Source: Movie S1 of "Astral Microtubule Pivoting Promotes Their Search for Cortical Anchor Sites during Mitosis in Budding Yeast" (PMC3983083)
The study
The authors film microtubules at high time resolution in mitotic budding yeast (Saccharomyces cerevisiae), in wild type and in strains lacking Kar9 (a linker between microtubules and myosin) or Num1 (a cortical anchor for dynein), to study how the mitotic spindle is positioned between mother and daughter cell.

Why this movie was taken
It is the wild-type example. One live cell in mitosis expresses GFP-TUB1 (GFP-labelled alpha-tubulin), so microtubules appear white on a dark, noisy background; the cell outline is not labelled. The thick bright line in the centre is the spindle; the faint thin lines growing outwards from its ends are astral microtubules. The spindle pole body (SPB) at the upper end is the daughter-bound one, the lower is the mother-bound one. Single panel; spinning-disc microscopy, each frame a maximum-intensity projection of 5 slices, 0.4 s apart, 400 frames, clock in minutes:seconds from 00:00 to 02:39. Scale bar 2 µm.

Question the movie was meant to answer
How do the astral microtubules at each end of the spindle behave over time, relative to the spindle?

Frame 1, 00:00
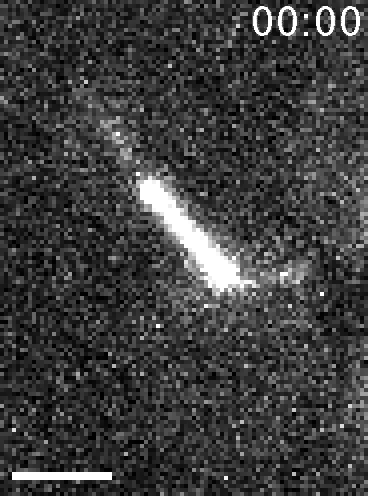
Budding yeast divides in a closed nucleus, so the spindle must be brought to the bud neck and aligned along the mother-daughter axis before the chromosomes separate. An SPB embedded in the nuclear envelope sits at each spindle pole. It nucleates the spindle microtubules on its nuclear face and a few astral microtubules on its cytoplasmic face. From other work, Kar9 links microtubule plus ends to the myosin Myo2, which walks along actin cables toward the neck and bud; dynein anchored at the cortex by Num1 then pulls on astral microtubules (PMC4127178). This wild-type cell gives the baseline: how astral microtubules at each pole are oriented, and how they swing, grow and shrink.

Here the cell has a compact bipolar spindle, a solid GFP-tubulin bar about 2.8 µm long, which fits late metaphase or the very start of anaphase. Summed over many frames, the faint haze of the cytoplasm outlines mother, bud and a neck about 1.4 µm wide: the spindle already lies through the neck, its daughter-bound SPB about 1 µm inside the bud. That SPB carries a faint astral microtubule, roughly 2 µm long, that nearly continues the spindle axis and ends close to the far bud cortex, as expected if it is under tension there. The mother-bound astral microtubule leaves at about 55-60° to the axis and ends near the side of the mother. One frame cannot show whether either orientation is stable, and projection cannot prove contact.

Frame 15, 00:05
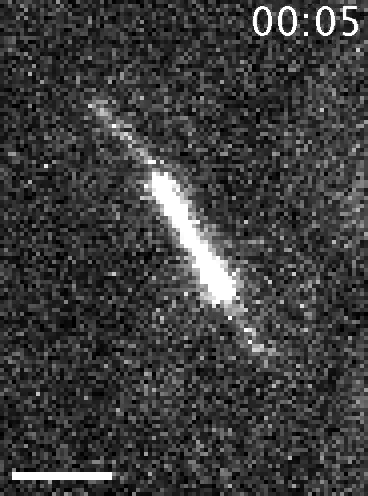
The mother-bound astral microtubule swings about its SPB while the daughter-bound one keeps its heading toward the bud. The mother-bound microtubule stays at a steep angle for the first 3 s, then sweeps about 55° in under 2 s and remains near the spindle axis. It passes through an intermediate angle at roughly constant length, about 1.3-1.5 µm, so it most likely pivoted at its base. Yeast astral microtubules grow only about 1.4 µm per minute (PMC6754230), too slowly for a new one to have replaced it. Its tip therefore leaves the side of the mother and is probably not firmly held. In fission yeast, thermal pivoting of a microtubule this long would give only a few degrees in 2 s (PMC4127178), so a brief motor pull, a release of stored bending or cytoplasmic flow is a likelier cause.

The spindle turns about 10° in the same sense without clear elongation. The daughter-bound microtubule barely changes direction, leaving a slight bend at its SPB. That fits a more constrained outer end, perhaps through Kar9-Myo2, but tension is not measured here.

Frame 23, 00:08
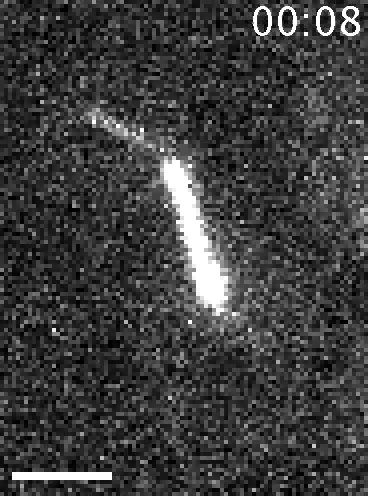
The spindle and its daughter-bound astral microtubule fold against each other at the daughter-bound SPB, so the near-alignment seen at the start was transient. Over 3 s the spindle turns about 12° while the microtubule rotates nearly 20° the other way, steadily rather than in one jump, opening the bend from about 15° to 45°. The SPB moves sideways by roughly 0.4 µm. The microtubule's outer tip shifts less and its length stays near 1.8 µm, so its base seems to move more than its tip. That supports a constrained outer end, perhaps held by Kar9-Myo2 or cortical contact. Towards the end the microtubule curves, which suggests a sideways or compressive load rather than pure tension along its length. What turns the spindle is not visible.

The mother-bound astral microtubule becomes shorter and fainter, dimming and partly recovering within a second or so. Yeast microtubules depolymerise too slowly for that, so tilting relative to the imaged slices is likelier than real shrinkage.

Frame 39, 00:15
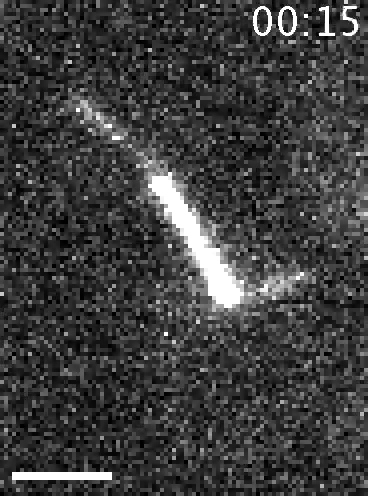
The spindle and its daughter-bound astral microtubule come back into near-alignment, in two steps. Up to about 00:12 the microtubule turns some 15° toward the spindle axis and largely straightens, while the spindle shows no lasting turn. The microtubule then holds its heading while the spindle rotates about 15° to meet it, closing the bend from about 45° to 15°. That order suits a microtubule under renewed tension turning the spindle, perhaps through Kar9-Myo2. However, the poles move in opposite directions and the spindle makes no net advance toward the bud, so forces at the mother-bound pole or nuclear drag could contribute. The microtubule also looks about 0.4 µm longer, probably part growth and part change in tilt.

The mother-bound microtubule swings back out to nearly perpendicular within about 2 s, dips by 20-25°, then swings out again. Its quick return at about 1.5 µm supports the earlier view that it had tilted rather than shrunk, and its repeated pivoting suggests a loosely held tip.

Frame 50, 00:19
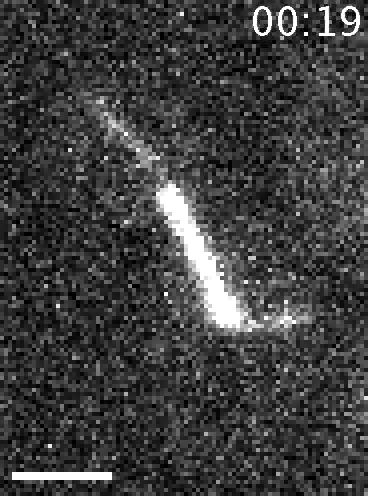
The mother-bound astral microtubule makes another full pivot about its SPB while the daughter-bound one holds its course toward the bud. It sweeps in stages from about 80° off the spindle axis to roughly 25° by 00:18, stays there briefly, then snaps back to 60-70° in about a second or less. Its visible length stays near 1.3-1.6 µm, so one loosely tethered microtubule has most likely pivoted back and forth. A swing of some 40° within a second is far more than thermal motion would be expected to give, so the faster return hints at a brief pull or release at its tip, with cytoplasmic motion another possibility.

The spindle rocks only about 5-10° and ends nearly aligned with the daughter-bound microtubule, their bend staying near 10-20°. This supports a more constrained bud-side connection, perhaps Kar9-Myo2, and that microtubule's tip stays within a few tenths of a micrometre of the far bud cortex. Even so, both poles slip back from the bud by 0.3-0.4 µm, so alignment here does not mean net pulling into the bud. The faint outline of the cell does not move with them, so the spindle itself slides back through the neck. A pull toward the mother, a weaker bud-side pull or the long astral microtubule pushing against the bud cortex could explain it.

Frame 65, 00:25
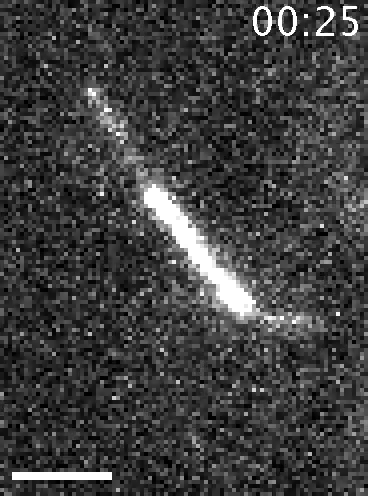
The spindle turns on the spot until it lines up with its daughter-bound astral microtubule, then slightly past. It rotates about 12°: roughly half comes in the first second or two, it pauses, and the rest follows after 00:23. Its poles shift about 0.3 µm in opposite directions while its centre moves budward by under 0.2 µm, so a turning force dominates rather than a net pull into the bud. The daughter-bound microtubule, about 2.5 µm long, keeps its tip close to the far bud cortex but not fixed there: the tip drifts some 0.3-0.4 µm as the base is carried the other way by the SPB. A contact that holds the microtubule at the cortex yet lets it slide, perhaps Kar9-Myo2 or dynein, would fit. Because the small bend ends up reversed, tension straightening that link cannot be the whole explanation.

The mother-bound microtubule closes from about 65° to 35-45° off the spindle axis, partly because the spindle turns, and does so smoothly without the earlier snaps. Its SPB moves toward the side it points to, so a weak pull there could help, but its tip shifts too, and being carried along is equally plausible.

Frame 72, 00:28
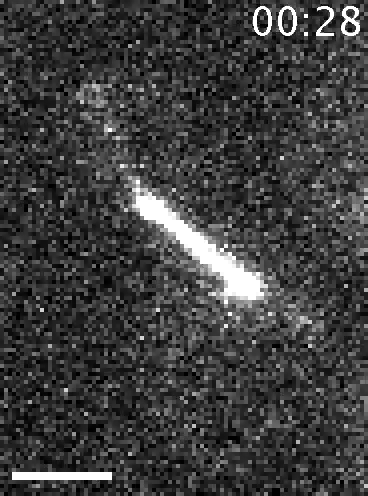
A quick turn of the spindle brings it close to its mother-bound astral microtubule and out of line with the daughter-bound one. The spindle holds its angle until about 00:27, then rotates some 13° in just over a second, continuing past alignment in the sense it turned before. Its centre moves only about 0.1 µm, so this is again torque rather than a net pull into the bud.

Both astral tips stay roughly in place while their bases swing with the SPBs. The daughter-bound bend therefore opens from about 10° to 30°, arguing against straightening tension there as the driver. The mother-bound microtubule closes from about 40° to 10° off the spindle axis at a length near 1.5 µm. Its tip looks better held than during the earlier snaps, so a brief mother-side pull could turn the spindle, perhaps through cortical dynein, though nuclear or cytoplasmic motion remains possible. Both astral microtubules end fainter without clear shortening, which more likely reflects tilt or focus than disassembly.

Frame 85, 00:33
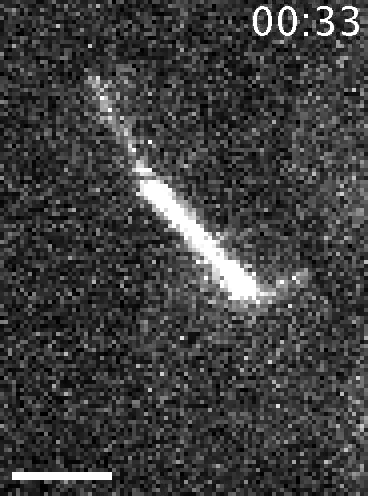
The spindle springs back toward its daughter-bound astral microtubule, and only later does the mother-bound one swing away. Within about a second, the spindle reverses some 8-9° of its last turn. Its centre stays put while both poles shift 0.2-0.3 µm. The daughter-bound bend closes from about 30° to 10-15° and stays small, with that microtubule still reaching toward the bud at just over 2 µm. A restoring torque through a constrained bud-side end, perhaps Kar9-Myo2, fits, as does relaxation once a mother-side pull ends.

The mother-bound microtubule first keeps its heading, 10-20° off the spindle axis, until about 00:31. It then sweeps out to 70-80° in under a second at a length near 1.1-1.2 µm, too fast for regrowth, although a second microtubule tilting into view remains possible. Its tip was therefore held only briefly, if at all. The spindle hardly turns during this sweep, so the swing passes little torque to it.

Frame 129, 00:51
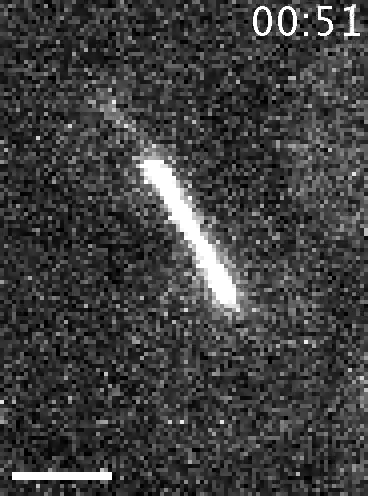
The daughter-bound astral microtubule shortens until its tip comes away from the far bud cortex, and it then swings without dragging the spindle along. Its tip lies at the bud cortex until about 00:43, then ends some 0.3 µm short of it. Its length falls from about 2.3 to 1.8-1.9 µm over the interval, close to the shrinkage of about 2 µm per minute measured for bud-side microtubules elsewhere (PMC6754230), so this is most likely real depolymerisation. It lines up with the spindle by 00:39-00:42, swings about 15-20° away by 00:48, then realigns as the spindle itself turns about 10°. Its tip shifts sideways by nearly 0.5 µm, so the bud-side link is not a fixed anchor.

The mother-bound microtubule stays nearly perpendicular at about 1 µm until 00:36. By 00:39 only a short trace seems to lean back along the spindle; it then fades, reappears near 30° off the axis by 00:48 and is barely resolved at the end. Tilting out of focus or shortening could hide it, and a new microtubule may have replaced it.

The spindle moves some 0.2-0.3 µm budward by 00:40, while the tip is still at the cortex, and falls back by about 00:45, as the tip leaves it. That timing would suit a bud-side pull that ends with the contact, but one coincidence does not prove it.

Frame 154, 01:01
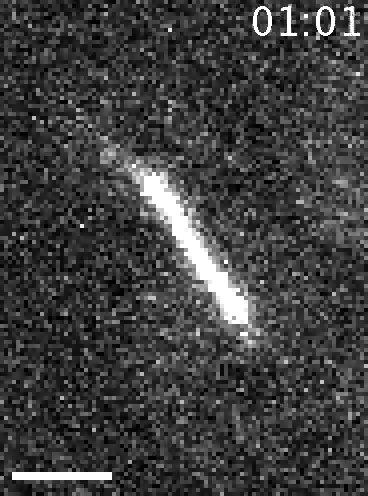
The daughter-bound astral microtubule now makes a fast pivot of its own, without turning the spindle. In under 2 s after 00:51 it swings about 25-30° away from the spindle axis. Its tip shifts by nearly 1 µm while the spindle keeps its heading to within a few degrees. It drifts partway back by 00:56, then becomes faint and short, near 1.1 µm, and ends about 20-25° off axis with its tip well inside the bud outline. The earlier picture of a constrained bud-side tip therefore no longer holds: a microtubule that has shrunk away from the far cortex can swing freely. The apparent loss of some 0.7 µm in 10 s is faster than typical shrinkage, so tilt probably adds to continuing depolymerisation.

The mother-bound microtubule shows only as a stub of about 1 µm or less, mostly near the spindle axis, with none of its former wide swings.

The spindle slips about 0.3-0.4 µm away from the bud, in uneven steps, while the cell outline stays put. A lost bud-side pull or a mother-side pull could explain this. It now measures about 3.5-3.7 µm against about 2.8 µm at the start, a steady gain of roughly 0.8 µm per minute. That suits slow early-anaphase elongation, although reduced tilt could contribute.

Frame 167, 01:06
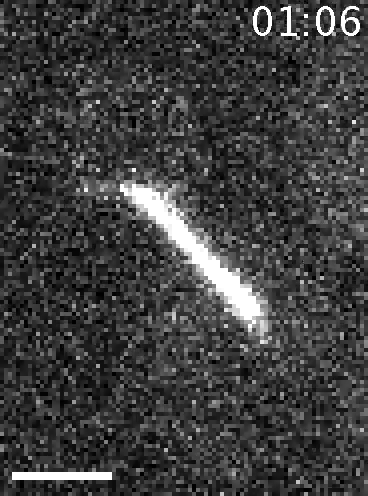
The daughter-bound astral microtubule swings first this time, reaching the side of the bud, and the spindle turns after it. Until about 01:04 the spindle holds its heading while that microtubule, about 1.1-1.2 µm long, wobbles roughly 10-30° off the axis. Over the next 2 s it sweeps about 30° in one sense, bringing its tip to within about 0.15 µm of the lateral bud cortex. The spindle rotates 10-12° the same way, so the bend still opens to about 40°.

The daughter-bound SPB shifts about 0.4 µm toward the swinging microtubule and that end of the spindle appears to curve toward it, as a sideways pull there would produce. With the tip now at the cortex, dynein captured there could supply that pull, as could a Kar9-Myo2 link travelling along actin, but cytoplasmic or nuclear motion could carry both together. The mother-bound SPB shifts by a similar amount the opposite way and the centre stays put, so this is torque without advance into the bud.

The mother-bound microtubule shows about 1 µm near the axis at 01:02, then only a stub; tilt or focus explains that better than shrinkage.

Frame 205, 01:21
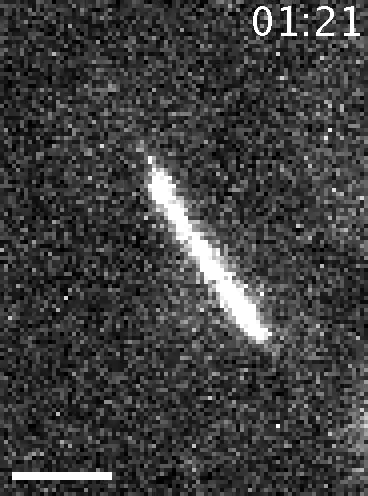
The spindle and its daughter-bound astral microtubule undo their last swing, and the microtubule ends a little past alignment on the other side. In the first few seconds the microtubule turns back some 20-25°, its tip leaving the side of the bud, and the spindle turns back about 7-8°. The spindle drifts partway out again by 01:14-01:16 while the bend narrows from 30-35° to about 20°. After 01:19 the microtubule pivots another 20-25° within 3 s and the spindle follows the same way by only about 6°. The microtubule, now near 1 µm, ends with its tip more than 1 µm from the bud cortex in projection. With no side contact in view, it is not surprising that its swings barely turn the spindle.

The spindle slips about 0.5 µm from the bud by 01:16, then regains 0.2-0.3 µm. The cell outline does not move with it, so this reflects fluctuating forces on the spindle, without steady advance. It measures 3.6-3.8 µm, a slight further gain that may include part of the aligned astral microtubule.

The mother-bound pole shows at most a faint stub, so its microtubule's behaviour cannot be judged.

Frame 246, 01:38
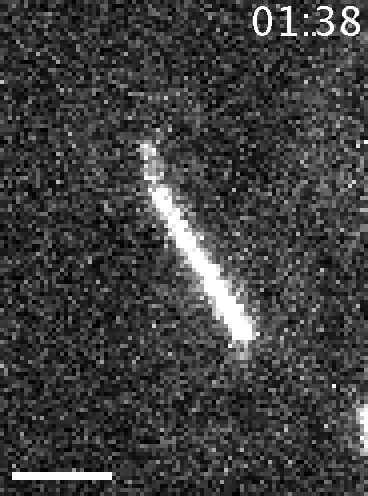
Both astral microtubules now pivot freely while the spindle barely turns. The daughter-bound one leans about 20° to one side of the axis at 01:23, flips about 40° to the other side within a second at 01:24, lies in line by 01:29-01:32, then leans back 20-30° to the first side by 01:35. The spindle stays within about 5°. The microtubule is only 1.0-1.2 µm long and its tip stays more than 1 µm inside the bud outline, so this is what a microtubule with no lateral cortical contact would do; a contact above or below the focal range cannot be excluded. Such swings take it across much of the bud's width, which could help it find a pulling site.

The mother-bound microtubule is resolved again. About 1 µm long at 01:35, it points some 25° off the axis, but by 01:38 a short stub points to the other side. A pivot is likely, though a second microtubule could have tilted into view.

The spindle moves no more than about 0.15 µm either way, so nothing pulls it steadily toward the bud. It now measures about 3.5-3.7 µm, slightly less than at 01:21, so aligned astral microtubules or tilt had probably added to that length.

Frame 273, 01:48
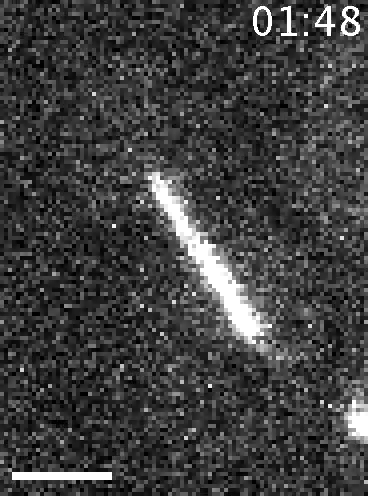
The daughter-bound astral microtubule flexes back and forth at its SPB while the spindle rocks only slightly. The bend opens from about 25° to 35-40° by 01:40, closes to near 20° at 01:41-01:43, opens to roughly 35° at 01:45, then narrows again. The spindle turns some 3-5° the opposite way when the bend opens most, so the two fold and unfold with little net torque. The microtubule stays near 1 µm, against over 2 µm early on, with its tip still more than 1 µm from the bud cortex in projection. A decline kept up for most of a minute fits genuine depolymerisation rather than tilt alone, and leaves the microtubule too short to reach the far cortex.

By 01:48 it has become faint but still leaves the SPB at 15-30° to the axis, so it has dimmed, probably by tilting out of the imaged slices, rather than lined up with the spindle. The spindle keeps the same length, about 3.6-3.7 µm, throughout.

The mother-bound microtubule is faint and comes and goes near its pole, so its swings cannot be followed reliably here. There is no sustained advance toward the bud.

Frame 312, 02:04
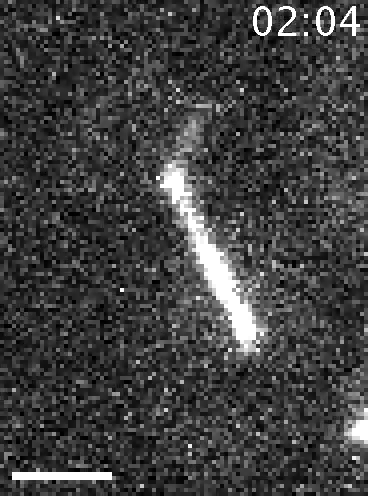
The daughter-bound astral microtubule flips across the bud in one large pivot, reaches the opposite side of the bud, and the spindle then rocks toward it. Until 01:54 it mostly leans 20-30° to one side, and by 01:56 it lies nearly in line. It regrows from about 1.1 to 1.5 µm over the same time, close to the 1.4 µm per minute measured elsewhere (PMC6754230). Between 01:57 and 01:58, in about a second, it then sweeps 60-70° to that same side, moving its tip about 1.6 µm, too fast for yeast dynein. The spindle turns by only about 5° during the sweep, so the tip was probably not held.

The sweep ends with the tip at the lateral bud cortex, where it stays within about 0.1-0.2 µm to the end, so this looks like capture. From 01:59 the spindle rotates some 9° toward the microtubule, swings back by 02:03, then turns toward it again, while the tip slides budward along the cortex and the bend falls from about 75° to 50°. Repeated turning toward a cortical contact suggests a pull on the SPB, through dynein or Kar9-Myo2. The centre hardly moves, so this is torque without clear advance.

The spindle measures 3.7-3.9 µm, still above its starting length. The mother-bound pole shows at most a stub near the axis.

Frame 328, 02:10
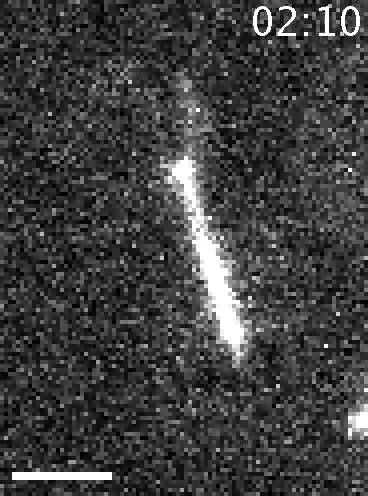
The daughter-bound astral microtubule and the spindle turn toward each other while its tip slides along the bud cortex, removing most of the sharp bend left by the earlier flip. Until about 02:08 the spindle holds its heading while the microtubule wobbles by only a few degrees, about 45° off the axis. Over the last 2 s the spindle rotates about 8° and the microtubule 10-15° the opposite way, so the bend closes to 20-25°.

The tip stays at the bud outline throughout and shifts some 0.4 µm along it toward the bud's far end. During the closure the daughter-bound SPB moves sideways toward the microtubule by about 0.2 µm. That is what tension on a link held at a sliding cortical contact would produce, supporting the suggested pull at 02:04, perhaps through Kar9-Myo2 or cortical dynein. The mother-bound pole moves the opposite way and the spindle centre hardly shifts, so this is again mostly torque; motion of the nucleus could contribute.

The microtubule stays near 1.7-1.8 µm, so it swings as a unit rather than regrowing in a new direction. The mother-bound pole shows only a faint stub near the axis.

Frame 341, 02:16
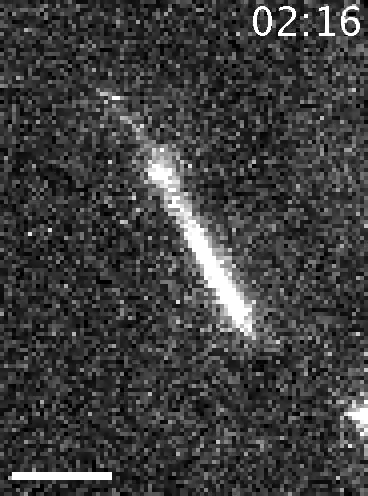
The daughter-bound astral microtubule leads this time, sliding along the bud cortex and then sweeping across the bud, and the spindle follows it through the largest turn in some time. From about 02:12 the microtubule's outer part bends along the bud outline before its base turns, placing the force out along the microtubule, at or near the cortex, rather than at the SPB. The microtubule nears the spindle axis at 02:14, then swings past it by 10-15° as its tip sweeps about 1.2 µm in just over a second. Yeast dynein drives microtubules at roughly 0.1 µm/s (PMC4339881), whereas Myo2 carries vesicles at about 3 µm/s (PMC9671497), so a Kar9-Myo2 pull fits the speed better, although elastic release of the bent microtubule and free pivoting remain possible.

The spindle rotates some 13°, about half of it in the final second, nearly restoring alignment. Its poles move almost 0.5 µm in opposite senses while its centre shifts by only about 0.2 µm budward, so torque again outweighs advance. The microtubule, now near 2 µm, ends with its tip a few tenths of a micrometre from the far bud cortex. The mother-bound pole shows only a faint stub.

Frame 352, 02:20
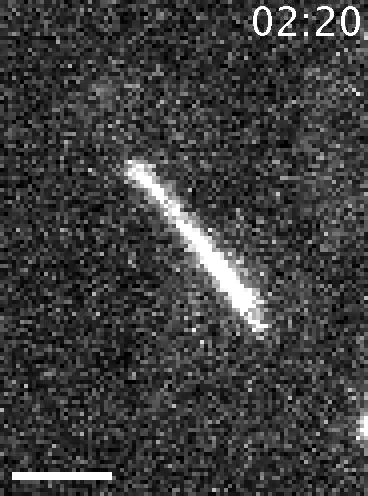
The spindle turns in line with its daughter-bound astral microtubule, slips back, then rotates past it. By about 02:17 that microtubule has straightened from its curved shape, and the spindle has rotated 3-4° toward it, leaving almost no bend. The spindle loses this gain by 02:18, then turns 8-9° in under 2 s.

The microtubule's faint outer end stays within about 0.3 µm while the daughter-bound SPB moves sideways by nearly 0.5 µm, so the bend reverses to 10-15°. This looks like a base moving around a held tip, as at 00:25, perhaps at a Kar9-Myo2 contact. Straightening tension would stop at alignment, so inertia-free overshoot needs another force, such as a second, unresolved microtubule or nuclear motion. The spindle's daughter-side end curves slightly as the turn begins, placing some force near that SPB.

The microtubule fades almost entirely, with a diffuse spot near its former tip, favouring tilt out of focus over disassembly. The spindle measures about 4 µm, perhaps partly an aligned mother-side stub, and its centre hardly advances.

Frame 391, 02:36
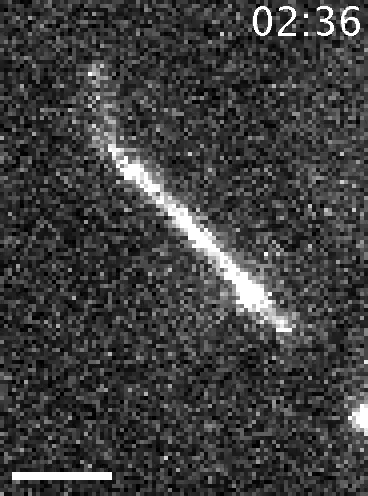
The daughter-bound astral microtubule now keeps its outer end at the far bud cortex while the spindle rocks beneath it. It is back by 02:23 at just over 2 µm, too soon for regrowth, so its earlier fading was tilt. Its tip then stays within about 0.2-0.3 µm for 13 s, right at the bud outline, which makes a held cortical end likely, perhaps through dynein or Kar9-Myo2. Yet the 20-28° bend persists, halving only briefly at 02:30 as the spindle turns back 4-5°. Any tension is therefore too weak, or too well opposed, to straighten the link. By 02:36 the signal near that SPB splits, a short branch following the spindle axis beside the longer microtubule to the cortex, so this pole probably carries a second, short astral microtubule.

The mother-bound microtubule is resolved again at 0.8-1 µm. It leans about 30-40° off axis at 02:30 and realigns by 02:33, probably by pivoting. Its alignment with the spindle inflates the apparent length of the bar: the spindle itself is close to 4 µm. Its centre makes no advance toward the bud while the tip is held.

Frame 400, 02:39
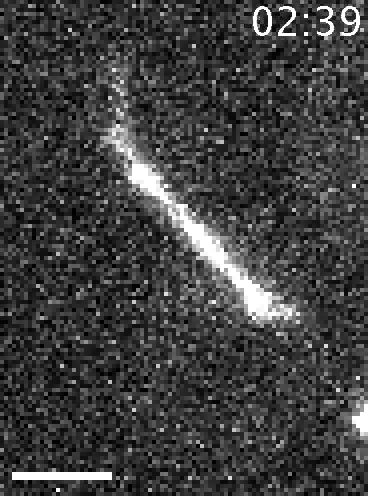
The mother-bound astral microtubule makes one more wide pivot while the spindle keeps its heading to within about 3°. It first tips some 15-20° to one side of the axis by 02:37, passes through alignment at 02:38 and ends about 40° off on the other side. It sweeps nearly 60° in 2 s at roughly 0.7-1.1 µm, too fast for regrowth, so its tip was probably not firmly held and passed little torque to the spindle.

The daughter-bound microtubule still ends at the far bud cortex, but its tip drifts sideways by about 0.4 µm, so the contact suggested at 02:36 slides rather than being fixed. Near that SPB the signal remains forked or kinked, in keeping with a second, short microtubule along the axis.

The spindle slips about 0.2 µm from the bud without elongating further. The movie thus ends with the spindle still lying through the neck and its orientation still fluctuating. At about 4 µm it is over 1 µm longer than at the start, which favours slow anaphase elongation, though reduced tilt is not excluded.

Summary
In this closed mitosis the spindle is steered from outside the nucleus by astral microtubules on each SPB. From other work, Kar9-Myo2 and Num1-anchored dynein can pull on them. The faint cytoplasmic haze outlines the cell: the spindle lies through the bud neck throughout, with its daughter-bound SPB about 1-1.5 µm inside the bud.

Until about 00:43 the daughter-bound microtubule, 2-2.5 µm long, ended at or close to the far bud cortex and swung little, while the mother-bound one snapped through 40-80° in a second or two. The daughter-bound microtubule then shortened to about 1 µm by 01:01-01:48, mostly left the cortex and pivoted widely, apart from a brief touch on one side of the bud at 01:06. It regrew, flipped to the other side of the bud in about a second at 01:57-01:58, slid along the cortex until 02:14, swept across the bud, and ended held near the bud's far end (02:23-02:36). The rates fit ordinary shrinkage and growth (PMC6754230), with tilt adding to some changes.

The spindle rocked over about 35°, sometimes turning after a daughter-bound tip reached or slid along the cortex (01:04-01:06, 01:59-02:04, 02:08-02:16). It slid up to about 1 µm back and forth through the neck while the cell stayed still, with no net advance into the bud. What supplied the force is not shown.

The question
Largely answered for this cell. Astral microtubules at both ends pivot about their SPBs within seconds, without the spindle turning equally. The mother-bound pivots show best at 00:03-00:05, 00:18-00:19, 00:31 and 02:37-02:39, the daughter-bound ones at 00:51-00:53, 01:23-01:24, 01:57-01:58 and 02:14-02:15. Near-constant lengths argue for pivoting rather than regrowth. In the first 37 s the mother-bound microtubule typically turned about 14° in 2 s, the daughter-bound one about 5° and the spindle about 4°. The daughter-bound value roughly doubled once its tip had left the cortex (00:44-01:57) and fell back to about 4° at the lateral contact. Pivoting thus depends on whether the tip is held.

The sweeps far exceed the thermal pivoting measured in fission yeast (PMC4127178), so driving or elastic release is likely. Pivoting may help a microtubule find a cortical pulling site, as proposed from other work. One cell cannot rank the two poles in general, because the mother-bound microtubule is often too faint to follow later; nor can it identify motors, and contacts are seen only in projection.

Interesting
1. The spindle lengthens from about 2.8 µm to 3.6-3.7 µm by 01:05, roughly 0.8 µm per minute, then slowly to about 4 µm, and its daughter-side half becomes dimmer. This could be early-anaphase elongation. Confidence is moderate, because tilt could contribute and aligned astral microtubules inflate some values. SPB and kinetochore markers tracked in 3D would test it.

2. Spindle position seems to follow bud-side contact: the spindle slides toward the mother as the daughter-bound microtubule shrinks from the cortex (00:41-01:16) and recovers part of that when it is at the cortex again (after 02:10). Loss and regain of a pull would explain this, but 00:15-00:21 is an exception. Confidence is low to moderate. Laser cutting of that microtubule and num1Δ cells would test it.

3. The spindle sometimes turns past alignment with its daughter-bound microtubule (00:25-00:28, 02:18-02:20). Straightening tension cannot do this alone, so mother-side pulling, an unseen microtubule or nuclear motion may add torque. Near 02:36-02:39 the daughter-bound signal forks, so a second short microtubule is plausible. Confidence is moderate for both observations, low for the cause. Plus-end labelling (Bik1 or Bim1) in thinner, faster slices would count the ends.

